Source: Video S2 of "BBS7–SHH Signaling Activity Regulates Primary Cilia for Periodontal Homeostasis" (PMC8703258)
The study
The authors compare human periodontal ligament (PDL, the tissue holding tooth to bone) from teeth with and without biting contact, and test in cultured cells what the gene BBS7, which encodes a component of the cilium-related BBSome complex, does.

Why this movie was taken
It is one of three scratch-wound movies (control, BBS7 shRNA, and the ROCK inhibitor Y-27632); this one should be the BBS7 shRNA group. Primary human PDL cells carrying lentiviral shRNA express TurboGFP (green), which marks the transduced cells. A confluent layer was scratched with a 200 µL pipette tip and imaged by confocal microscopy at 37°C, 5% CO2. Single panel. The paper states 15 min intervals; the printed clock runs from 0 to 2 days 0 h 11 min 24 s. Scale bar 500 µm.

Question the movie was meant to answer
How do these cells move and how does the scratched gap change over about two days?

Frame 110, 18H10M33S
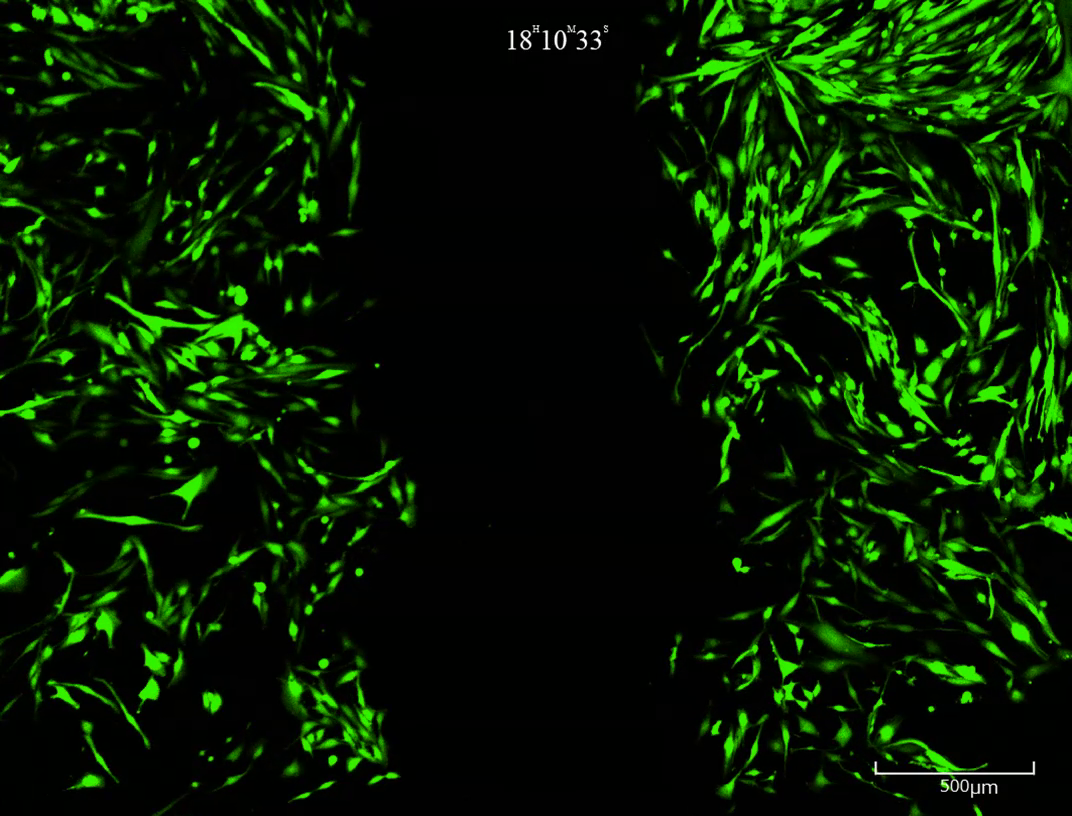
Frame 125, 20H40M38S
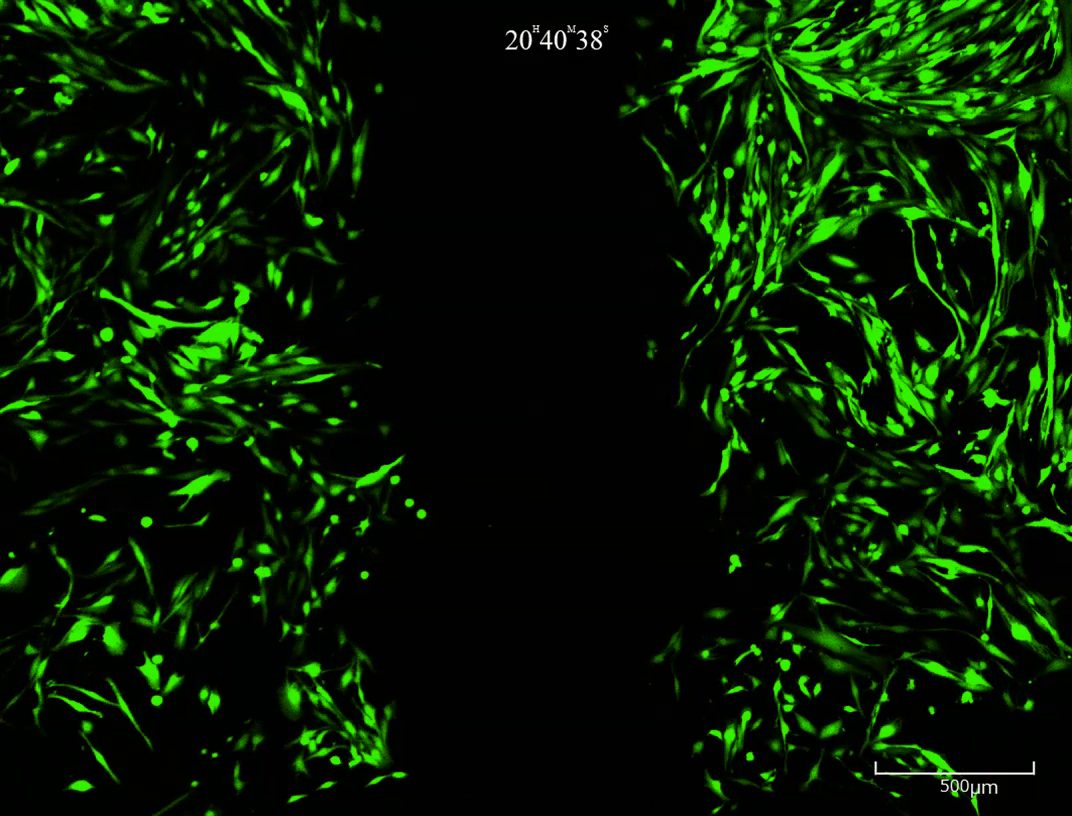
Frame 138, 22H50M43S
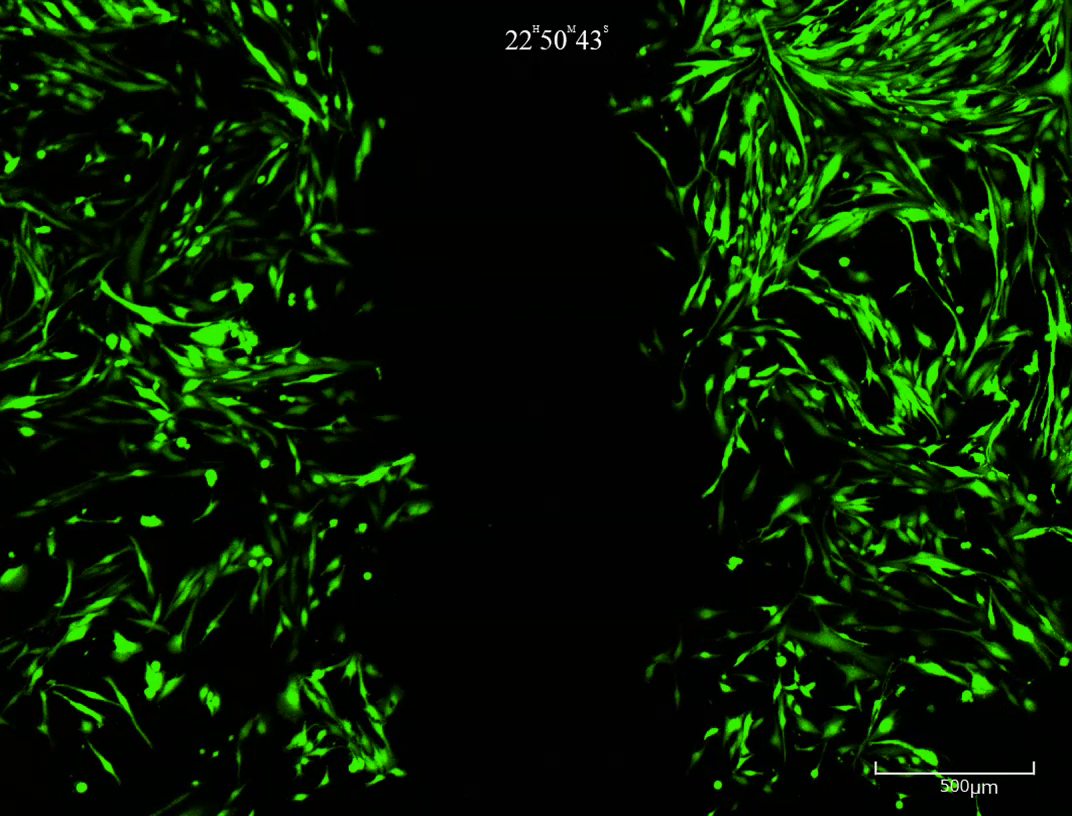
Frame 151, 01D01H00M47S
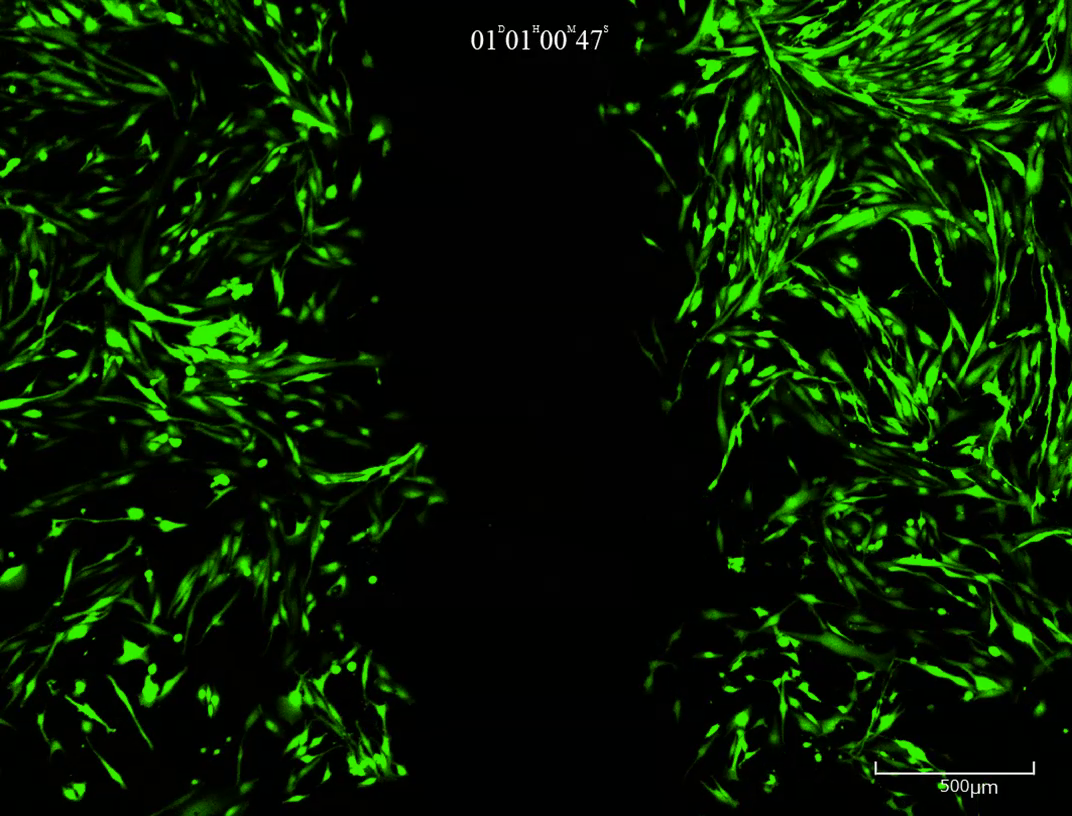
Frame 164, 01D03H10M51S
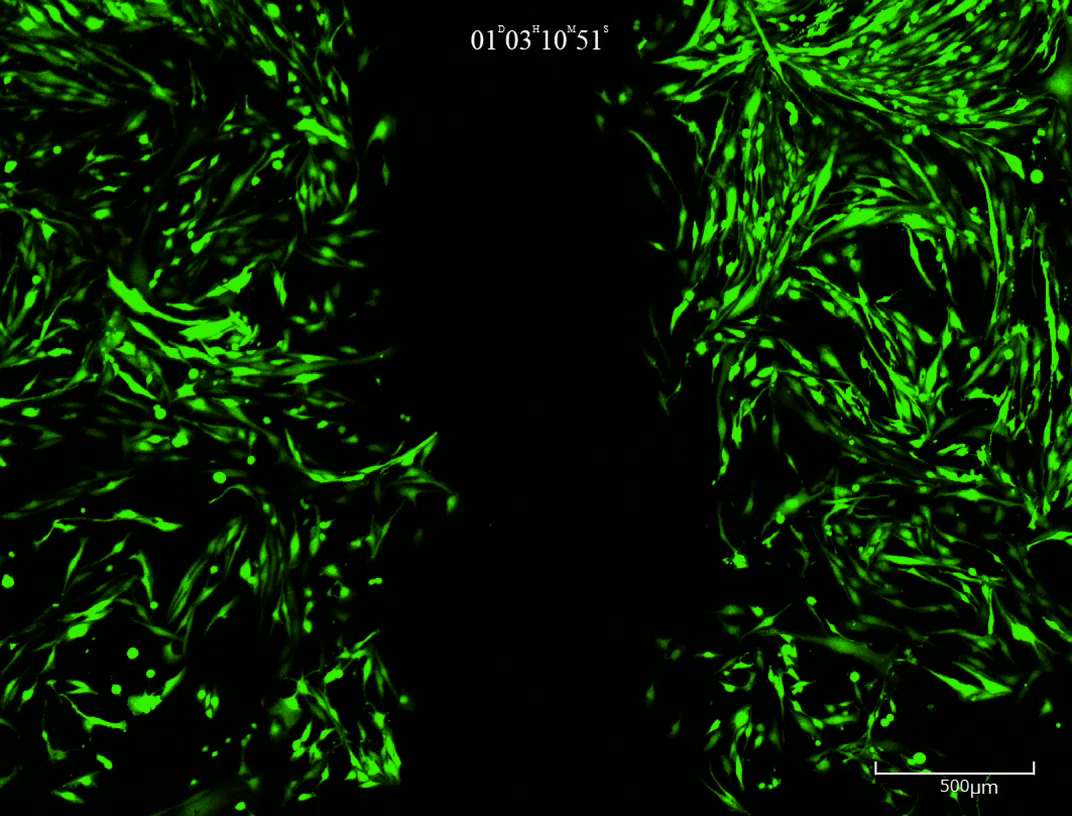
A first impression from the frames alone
Front cells on both margins divide in one window about 20–23 h after wounding. Seen: the lone dim cell splits at about 20 h, three neighbouring leaders pinch in two at about 21–21.7 h on the opposite front, and a swirl cell follows at about 23 h. A leading-group spindle divides again at about 36 h. The two margins are about 0.9 mm apart, so neighbour contact cannot time this. Established: loss of contact inhibition or fresh serum can bring quiescent fibroblasts into the cycle, with mitosis roughly a day later. Inference: the wound or medium change set a shared cell-cycle clock. If so, these cells sense free space well enough to re-enter the cycle while failing to travel into it, which would separate the two wound responses. The sample is only five divisions, picked out by eye.

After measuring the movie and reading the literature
Wound-edge cells divide throughout, not in one burst
Cell divisions do happen at the wound edge 20–23 hours after the scratch, but they are 16 of 199 divisions counted across the field over two days, about what a steady rate predicts, with only a modest and unproven excess at the edge itself.

The tests that would prove a wound-set clock are missing or came out against it. There is no unwounded or medium-change field, and no 3 h window stands out: p=0.68 for all 199 divisions, p=0.55 for the 39 within 150 um of the gap. The power of that scan on 39 events was not tested.

The divisions themselves are real. Four of the five named events were checked: the lone cell ahead of the right margin splits at 20 h, and three neighbouring left leaders at 20.8, 21.3 and 21.5 h. Their daughters re-spread. The swirl cell was not checked. A later division shows near 36 h.

I searched the movie for round cells becoming two-lobed and labelled candidates by eye. Division is scarce for 6 h (2 events), then continuous. The 20-23 h window holds 16 of 199, against 14.9 expected; 114 of 199 lie over 400 um from the gap. Most of what the first reader saw is therefore a sample of ordinary growth in serum-rich medium; the serum cause is inferred.

Several measurements point the other way. At the front, 20-23 h is the highest window, with 8 events against 3.7 expected. Front cells take 8/39 there and interior cells 8/160 (p=0.004), though the window was chosen from these events, seven of the eight are on one margin, and counting the close trio once gives p=0.028. The control, which did not choose the window, shows 10/39 against 14/138 (p=0.016). Y-27632 does not: 1/24 against 12/139.

Edge cells are less crowded and easier to see. Matched for crowding, front and interior divide at 8.1 and 6.8 per 1000 cell-hours over 48 h. Yet at 18-24 h the figures are 16.8 and 5.4, and in control 28.8 and 6.8. A broad edge rise from about 15 to 36 h is thus plausible in two fields, at about 40% here, while a narrow clock is about 5%. The counts are 9 and 16 events.

The proposed split, dividing but not travelling, is not shown: the edge rise is weaker in this movie than in the control, and cause and BBS7 effect are untested with one field each. The paper does not measure division in Figure 3 or in the text and supplement read. That division contributes to scratch closure is known (PMC4208362, opened); what remains is this small census.

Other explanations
1) Narrow shared clock set by the wound (about 5%): needs a peak that survives a scan; p=0.68 all, 0.55 front; front divisions continue to about 40 h. 
2) Broad wound-edge entry into the cycle added to background (about 40% in this movie, higher in control): for, front per-cell rate 8.0-15.9 per 1000 h at 15-36 h v 0-5.3 at 3-15 h, matched-crowding rates at 18-24 h 16.8 v 5.4 here and 28.8 v 6.8 in control, control p=0.016 and 0.001. Against, 9 sparse-front events in that bin, no edge rise in Y-27632, edge visibility may change as cells spread. 
3) The left trio being sisters or cousins (about 25%): within about 39 px (120 um), left margin only; frames 36-120 did not resolve a lineage. 
4) Field-wide serum or medium pulse (about 15%): few divisions in the first 6 h in shBBS7 (2) and control (6) fit, but Y-27632 has 14 in 0-3 h and no common later peak. 
5) Death or fragments instead of mitosis for the four checked events (about 3%): daughters re-spread.

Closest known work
PMC4208362 (opened, passages), the nearest opened: 3T3 scratch assay; front advance is motility plus proliferation, doubling 15-30 h. Same: division contributes to closure. Different: no mitoses timed or mapped, other cells. PMC8213172 (not opened, abstract): leading-edge cells are induced to migrate and proliferate. PMC13319447 (not opened, abstract): scratched liver progenitor cells show G1 arrest and binucleation at 10-12 h. PMC7693466 (not opened, abstract): cilia resorb at cell-cycle re-entry. Left as new: only a mitosis census by time and edge distance in scratched PDL cells, one field per condition; the searches were few.

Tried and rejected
Scan for a narrow window (none significant). Hourly dispersion: shBBS7 p=0.18; control p=0.004, against a smooth process there. First edge mask counted dark patches inside the sheet as gap and was replaced. Raw front v interior rates (6.2 v 3.5 here; 6.9 v 2.1 control; 3.3 v 1.75 Y-27632) shrink to 8.1 v 6.8 here, but stay 8.6 v 3.9 in control, and are 4.2 v 4.3 in Y-27632, after matching crowding. Labelling was by one observer and not blind to time (index order follows time). Y-27632 candidates were still mostly real at the end of the last sheet, so that census is incomplete and absolute rates should not be compared across movies. The control's fall after 33 h comes with many round cells late on and may be damage. Not run: lineage of the trio, scan power, unwounded field, medium-change control (the last two cannot be run from these files).

